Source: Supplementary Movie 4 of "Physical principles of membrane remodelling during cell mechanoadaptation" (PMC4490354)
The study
The authors change the spread area (by stretching the substrate) or the volume (by changing medium osmolarity) of adherent mouse embryonic fibroblasts, and film how the plasma membrane responds.

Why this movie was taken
It compares two fibronectin-coated substrates during the same osmotic treatment. Top: a cell on a polyacrylamide gel (about 30 kPa), through which water can flow. Bottom: a cell on a soft, hydrophobic silicone elastomer (about 8 kPa). Cells express pEYFP-mem, a membrane-targeted fluorescent protein, shown in grey. They are filmed before, during and after 3 min in 50% hypo-osmotic medium; iso-osmotic medium is then restored. The printed label between the panels gives time and current medium; it reads 1 min in the first frame and 10 min in the last. Each inset enlarges the white square in its panel. Scale bar 20 µm. Brightness is not corrected for photobleaching.

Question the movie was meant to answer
Does the membrane's response to the change in osmolarity depend on the substrate under the cell, and if so, when and where does it differ?

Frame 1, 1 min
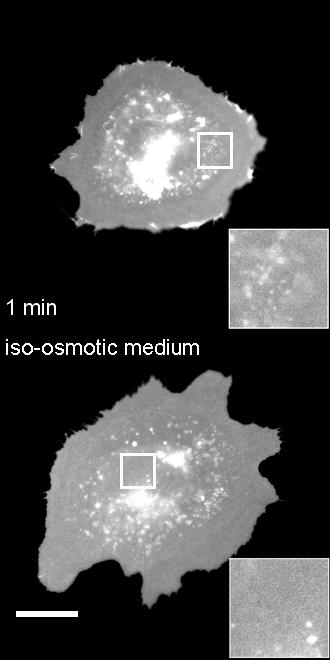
Each fibroblast is wrapped in a nearly inextensible lipid bilayer, anchored to an actin cortex and, through integrins, to fibronectin. Since a bilayer tolerates only a few percent of area strain before rupturing, a swelling cell must draw on folds, ruffles and other reserves, or add membrane by exocytosis. When it shrinks again, it has to store or internalise the excess. Halving the osmolarity will drive water inward across the membrane; restoring it will drive water out. Water leaving the basal face can drain into the hydrated gel, but the hydrophobic elastomer should block it, so any difference would be expected mainly on the adherent side and after the return to iso-osmotic medium.

At this baseline both cells are well spread, and pEYFP-mem gives an even signal across their thin margins, so the surface membrane is smooth at this resolution. The brighter label around the nucleus is probably Golgi and recycling compartments, and the scattered puncta endosomes or other vesicles. The cell on the gel has intense patches along its edge, probably ruffled or folded membrane; the cell on elastomer has a more lobed outline with fine marginal spikes. Both insets show only existing puncta, a few of them in the elastomer cell, on an otherwise uniform membrane, with no obvious large dilations.

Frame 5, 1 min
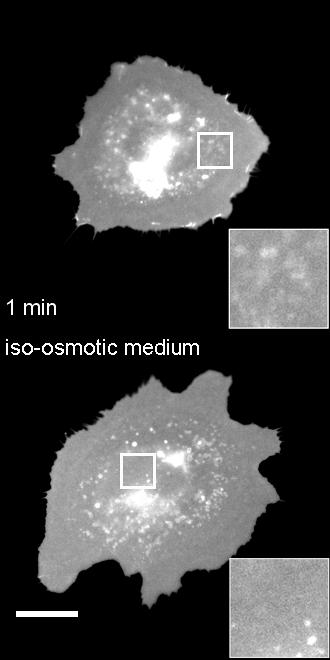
Still in iso-osmotic medium, the fibroblast on the gel is remodelling its own edge, while the cell on elastomer holds its outline and only its puncta jostle, as expected of trafficking vesicles. Most of the gel cell's change falls in one abrupt step. The intense pEYFP-mem patches along its margin shrink, the edge advances slightly at several places, including the pointed side nearest the boxed region, and fine spikes become visible, while the opposite tip draws back a little. Probably actin-driven protrusion is unfolding ruffled membrane into flat lamella, which would use stored area without needing new membrane.

The internal puncta blur at the same step, so a focus shift toward the adherent face could explain part of the fading and the newly visible spikes, though not the altered outline. Neither boxed region forms dilations, so this difference is best treated as baseline edge activity, not yet as a substrate-dependent osmotic response.

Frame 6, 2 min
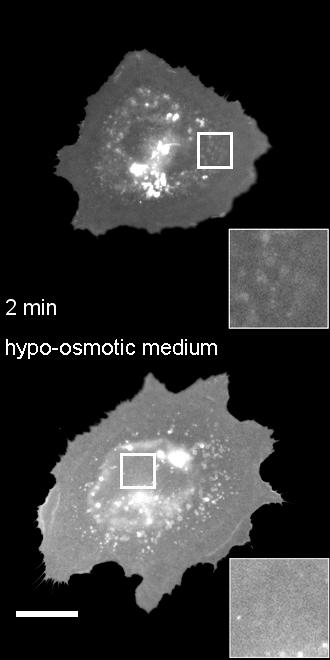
Water is now entering both fibroblasts, and the cell on the gel appears to be using up surface reserves. The remaining intense pEYFP-mem patches along its margin fade almost completely, the long spikes at its lower-left corner and most of those near the box disappear, and only a few on the upper-right edge remain. Its upper tip moves outward by roughly 2 µm and its spread area rises by about 1%, probably as rising membrane tension flattens folds into the surface. The whole cell also dims by more than a third in this one step, far more than it bleaches between other frames, so a change in focus or illumination must explain part of the fading. Its perinuclear label now resolves into separate bodies, probably because it is less saturated rather than because the Golgi has fragmented.

The cell on elastomer instead loses between 2 and 3% of its spread area. Its lower-left lobe pulls back leaving fine retraction fibres and other stretches of edge become concave, while the bottom lobe extends and rounds. Faint arcs appear just inside the margin, probably ruffles. Hazier perinuclear label would fit a thickening cell, or defocus. Neither boxed region shows dilations, so inflow has not yet produced a clear substrate-dependent response there.

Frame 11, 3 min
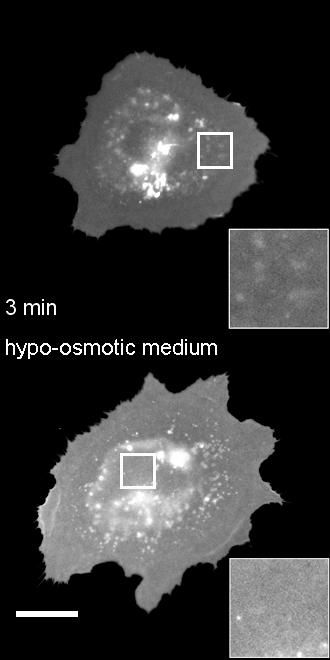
Both fibroblasts seem to be accommodating the added water without visibly reshaping the membrane in either boxed region: pEYFP-mem stays even there, apart from shifting vesicles in the gel cell and a nearly stationary punctum in the elastomer cell. Neither cell spreads appreciably, so the added volume probably goes into height, which this view cannot measure, with area drawn from folds too small to resolve.

The modest changes are at the margins. On the gel, the side near the boxed region pulls in slightly in one early step, becoming scalloped with fine spikes that then persist, probably retraction fibres held by adhesions; small bright folds also reappear along the edge. The earlier loss of spikes was therefore temporary or partly a focus effect, and weakens the idea that tension had used up the gel cell's reserves. On elastomer, the lower-left fibres shorten and one right-hand lobe rounds out, while the marginal arcs remain. Swelling still reveals no clear substrate-dependent difference.

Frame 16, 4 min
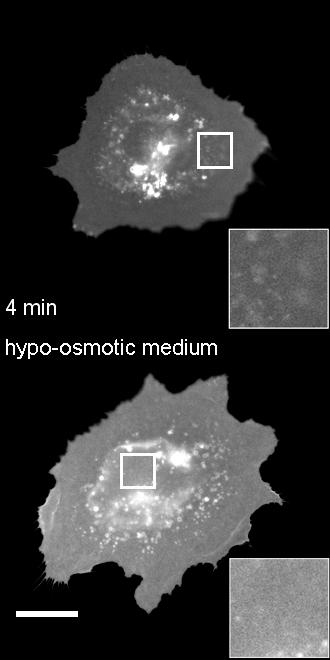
Late in the hypo-osmotic period, both fibroblasts keep their spread area and their boxed membrane nearly smooth, so whatever water they have taken up still forms no visible dilations. Only shifting, hazy vesicles appear in the gel cell's box, and the small punctum in the elastomer cell's box dims.

The gel cell is still turning over its edge. A short pEYFP-mem fold at its lower margin near the boxed side lengthens into a thin line just inside the border, then becomes faint and diffuse. This is probably an actin-driven ruffle folding back and flattening, though the edge there also blurs in the last step. Such a fold suggests that swelling has not exhausted its membrane reserves.

On elastomer, the marginal arcs persist and the lower-left retraction fibres become clearer again. Internal puncta look broader, and a sharper ridge borders the nuclear region. Swollen vesicles and a taller cell are possible, but a focus change could explain both. There is still no clear substrate-dependent response.

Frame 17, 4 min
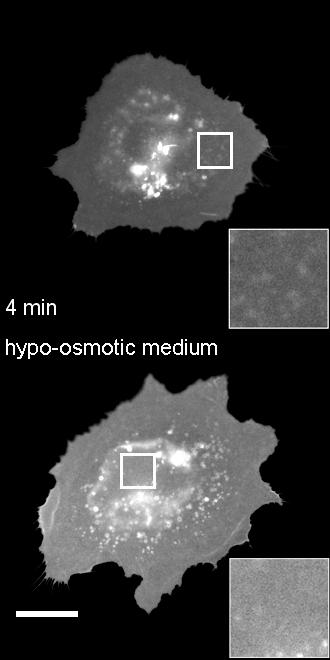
At the end of swelling, neither fibroblast has visibly changed how it stores membrane, and the boxed surfaces remain smooth on both substrates. Most of the change in the gel cell is probably a focus shift toward its adherent face: the edge and the spikes near the box sharpen together while many perinuclear vesicles blur. Those spikes are probably retraction fibres that were there all along, held down by adhesions.

The fold at the gel cell's lower margin is again a crisp line in nearly the same place, so its earlier fading was probably defocus rather than a ruffle flattening. Its persistence suggests that swelling has not pulled all visible surface folds flat. A thin pEYFP-mem process beside the perinuclear bodies, hazy before, is now sharp, possibly a membrane tubule of the Golgi or recycling compartment.

The elastomer cell keeps its lobes, marginal arcs and retraction fibres almost unchanged. A substrate-dependent response has still not appeared before water is drawn back out.

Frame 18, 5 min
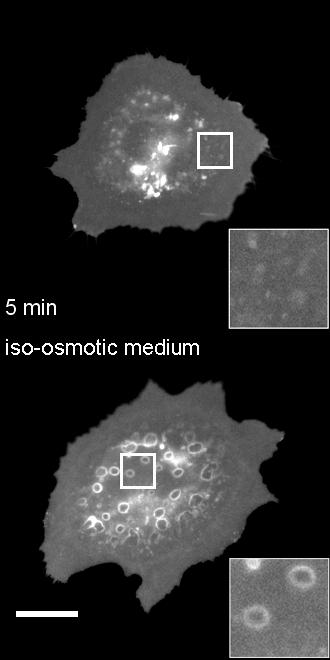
The elastomer cell now responds quite differently from the gel cell, and it does so once iso-osmotic medium draws water back out. Within this step, about two dozen pEYFP-mem-bordered rings, mostly 2-4.5 µm from rim to rim, appear under its central region, two of them inside the box where the membrane was smooth. Their dim centres suggest membrane-bound, water-filled pockets. Water leaving the basal face probably cannot enter the hydrophobic elastomer, so it collects there and pushes the membrane inward between adhesions, which also stores surplus area. Rings lying across the darker nuclear area fit a position beneath the nucleus. Swollen endosomes are an alternative, especially as many puncta vanish, but shrinkage should not inflate them and a focus change could hide them.

The margin takes part too. The elastomer cell abruptly loses nearly 5% of its spread area as most of its edge draws inward, a right-hand lobe narrows, and the marginal arcs and lower-left fibres fade. Pulling in the edge would add to the membrane that has to be stored.

The gel cell, given the same medium, forms no rings and keeps its area and faint puncta, consistent with water draining into the gel. It shows no sudden shrinkage either, so the view does not reveal how much water it has lost.

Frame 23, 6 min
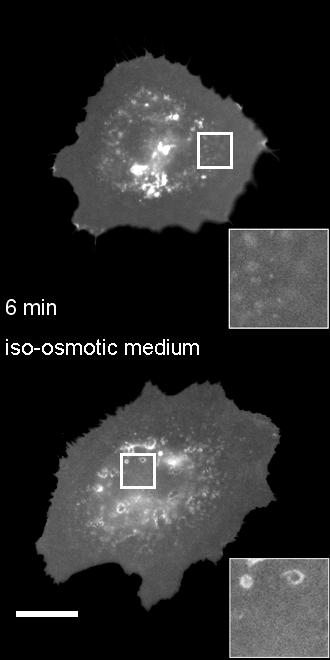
The elastomer cell is now dismantling its pockets. Its pEYFP-mem rings do not simply fade together: some first enlarge, and two neighbours below the nucleus become one larger pocket, probably by merging. Most then shrink and turn ragged and gapped, with small ones near the lower left vanishing early. In the box, the lower ring breaks up and disappears, while the upper one grows, then contracts to a crumpled remnant. A smaller, brighter ring about 1.4 µm across drifts in from the box's upper border and does not shrink.

The ragged outlines suggest that membrane is being pulled back piecemeal, as trapped water escapes. In an ATP-depleted cell from the same study (Supplementary Movie 7), similar rings collapse to bright puncta that persist, so the shrinking may be partly passive while the final clearing needs energy. Fibroblasts resorb the smaller folds left by release of stretch with actin (PMC10569792); this label cannot show whether actin also clears these pockets. The many remaining puncta could be pocket fragments, endocytic vesicles or endosomes returning to focus. Meanwhile the narrowed right-hand lobe spreads again, and the cell regains about 2% of its area, which could take up some recovered membrane.

The gel cell still forms no rings; its marginal fold fades and vesicles sharpen, partly through focus. The substrate difference is strong, and the pockets are already shrinking.

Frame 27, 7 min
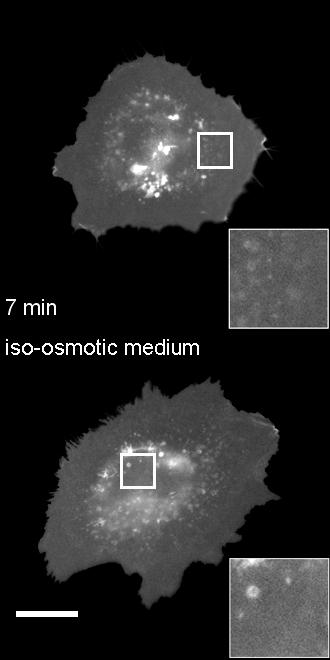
The elastomer cell has nearly finished clearing its pockets, and the last ones go quickly. In the box, the crumpled upper pocket collapses at the start of the interval into an irregular pEYFP-mem patch, then a single punctum. The larger pocket below the nucleus shrinks to a fragment and is gone, while ragged rings beside the nucleus give way to fainter puncta. This inward collapse fits membrane being reabsorbed as trapped water escapes, though the final puncta could be either folded surface membrane or internalised vesicles.

The small bright ring in the box behaves differently: it keeps its size and drifts slowly. It is probably a vesicle, or a pocket that has pinched off, rather than an open one.

The elastomer cell's upper-left edge meanwhile becomes more serrated and its right-hand points sharpen, probably as margin draws back between adhesions. The gel cell still forms no rings; its spikes sharpen and vesicles blur together, largely a focus effect.

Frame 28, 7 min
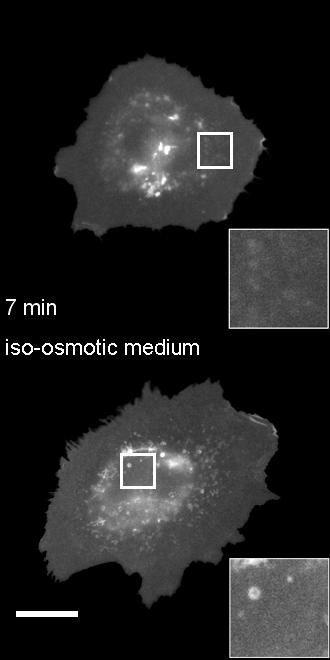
With its pockets gone, the elastomer cell has returned to a smooth central membrane and ordinary edge activity. No new dilations form, although the iso-osmotic medium is unchanged, so the pockets were a passing response to the medium switch rather than a lasting state. The small pEYFP-mem ring in the box keeps its size and barely moves while every open pocket has collapsed, which strengthens the idea that it is a closed vesicle. At the upper-right margin, the folds brighten into several short parallel lines just inside the border, probably an actin-driven ruffle that gathers some surplus surface. Sharper puncta around the nucleus may reflect focus more than new endocytosis.

The gel cell stays free of rings but makes its most abrupt change since the medium was restored. It loses between 1 and 2% of its spread area as its upper-left side and pointed tips draw in slightly, and the spikes near its box shorten to stubs, perhaps because retraction fibres are being drawn in. It also dims by about a sixth in this single step, so a change in focus or illumination probably exaggerates the loss. No pockets accompany this contraction, so the gel cell can give up a little spread area without forming visible dilations.

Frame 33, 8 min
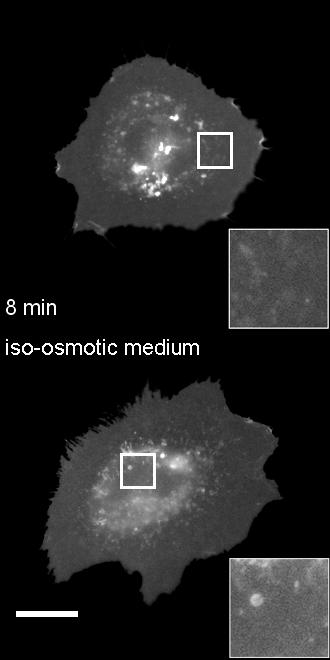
The elastomer cell has moved from clearing its pockets to ordinary edge remodelling. Its lower-right margin advances by up to about 3 µm, filling the notches between the earlier points until the border is smooth and convex. A faint pEYFP-mem fold appears briefly along the lower part of this new edge. Meanwhile, the parallel folds at the upper-right margin thin and mostly fade as that margin draws back, and the upper-left edge retracts into deeper serrations, probably retraction fibres held by adhesions. Retraction outweighs protrusion, so spread area falls by about 1.5%. Actin-driven protrusion on one side and retraction on others would redistribute membrane, perhaps including area recovered from the pockets, though this label cannot trace its origin. No pockets return. The small ring in the box drifts by less than 1 µm and stays about 1.4 µm across; its centre brightens and dims from frame to frame, so focus is a better explanation than a shrinking vesicle.

The gel cell also stays free of rings and nearly keeps its outline. Its fine spikes reappear near the box and lengthen at the lower-left corner as vesicles sharpen, so part of their earlier shortening was probably optical; those at the pointed tip stay short.

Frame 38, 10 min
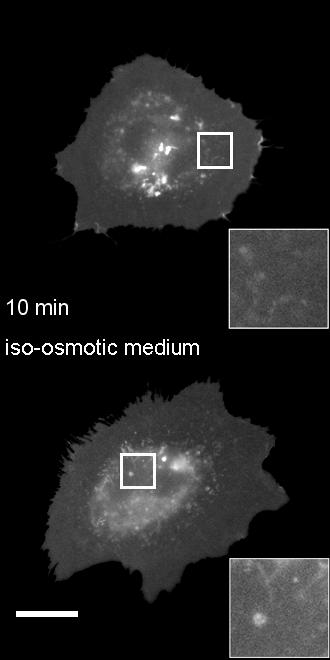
The elastomer cell remains free of pockets and keeps moving membrane around by ordinary edge dynamics. Its right-hand point pushes outward by roughly 2 µm and broadens along its underside, with faint pEYFP-mem folds just behind the new edge, probably actin-driven protrusion with ruffling. The margin directly below changes by no more than about 1 µm, so the notch there forms mainly because the point overtakes it. The upper-right folds fade while that margin and the serrated upper-left edge draw back further, and the cell's spread area continues to fall slowly.

In the box, the small ring drifts about 2 µm toward the cell's lower side and stays about 1.4 µm across. Its centre is often as bright as its rim, as focus or its small size could make it, so a closed vesicle remains likely. Fine branching threads that appear nearby and persist could be membrane tubules or shallow wrinkles.

The gel cell keeps its outline and never forms rings; its spikes look longer at the end, probably partly through focus. In this pair, then, the pockets form beneath the cell centre, only after iso-osmotic medium returns, and largely disappear within about 2 min, as expected if the elastomer traps expelled water.

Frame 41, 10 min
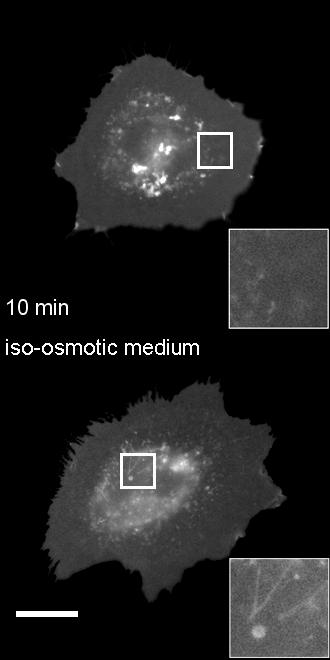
The elastomer cell still carries membrane activity in its former pocket region, but no pockets re-form. In the box, the faint, wavy threads become longer and straighter, and two of them meet at a sharp point near the round body. That point moves about 2 µm toward the body, while the body shifts less. Straightness suggests tubules under tension, probably drawn along microtubules or held at an attachment, so shallow wrinkles now look less likely. pEYFP-mem cannot show whether these tubules open to the surface or belong to endosomes.

At the right-hand point, the earlier advance reverses: the tip draws back about 1 µm as bright folds gather just behind it, probably a ruffle holding membrane that the shrinking edge no longer needs.

The gel cell again forms no rings or threads. Its spikes fade and its border softens while its vesicles sharpen, consistent with focus moving above the adherent face. The pocket response therefore remains confined to the elastomer cell, shortly after iso-osmotic medium returned.

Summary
The plasma membrane stretches little, so a fibroblast must draw on surface reserves when it swells and store or internalise surplus when it shrinks. In iso-osmotic medium (1 min), both cells had smooth pEYFP-mem surfaces between vesicles and shifting edges. At the change to hypo-osmotic medium, spread area rose about 1% on the gel and fell between 2 and 3% on elastomer; it then stayed constant to 4 min and neither cell formed dilations. Added volume probably went into height, which this view cannot measure. After iso-osmotic medium returned, the elastomer cell had by 5 min lost nearly 5% of its spread area and formed about two dozen membrane-bordered rings, mostly 2-4.5 µm from rim to rim, beneath its central region. They are probably pockets of expelled water trapped between the basal membrane and hydrophobic elastomer, which also store surplus membrane. Some enlarged or apparently merged before turning ragged and collapsing around 6-7 min, leaving puncta and one small ring. Edge remodelling then continued to 10 min, with slow loss of area. The gel cell formed no rings and kept its area at the switch, consistent with water draining into the gel; it contracted slightly near 7 min, and many of its other changes were partly focus shifts.

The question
In this pair of cells, yes. The clear difference comes after the return to iso-osmotic medium: pockets beneath the cell centre, together with a sudden inward movement of the edge, on elastomer only. The 3 min frame shows smooth boxed membrane on both substrates; the 5 min frame shows rings only on elastomer; by 7 min nearly all have gone. The movie only partly answers why. There is one cell per substrate, and the substrates differ in stiffness as well as water permeability. The gel cell shows no sudden shrinkage at the labelled switch, so how much water it lost then is unknown. No side view or fluid marker confirms that the rings are basal, water-filled pockets, and small folds would be unresolved. The study's stretch comparison (Supplementary Movie 5) supports trapped water: when stretch is released, similar rings form on the gel, which can expel water, while the cell on soft elastomer shows only small spots.

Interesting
First, the rings spare the elastomer cell's outer lamella: those detected at 5 min lie at least about 11 µm from the edge. Water there may escape at the nearby edge, or adhesion may be tighter. The pattern is clear, its cause uncertain. Imaging paxillin with an extracellular dye by confocal microscopy, on patterned adhesions, would test this.

Second, one small ring in the box, steady at about 1.4 µm, outlasts the pockets, and straight threads converge near it by 10 min. It may be a closed vesicle near membrane tubules; I am moderately confident of the vesicle, less of any connection. Quenching extracellular dye would show whether each is sealed, while endosome markers and nocodazole would test the tubules' identity and microtubule dependence.

Third, the elastomer cell's upper-left margin becomes increasingly serrated from about 7 min, most deeply near 9 min, as spread area falls by a further 5-6% between 6 and 10 min. Contractility may rise after shrinkage, pulling membrane back between adhesions. The change is clear, but a link to osmotic recovery is speculative. Traction imaging, a Rho-kinase inhibitor and untreated cells would test it.

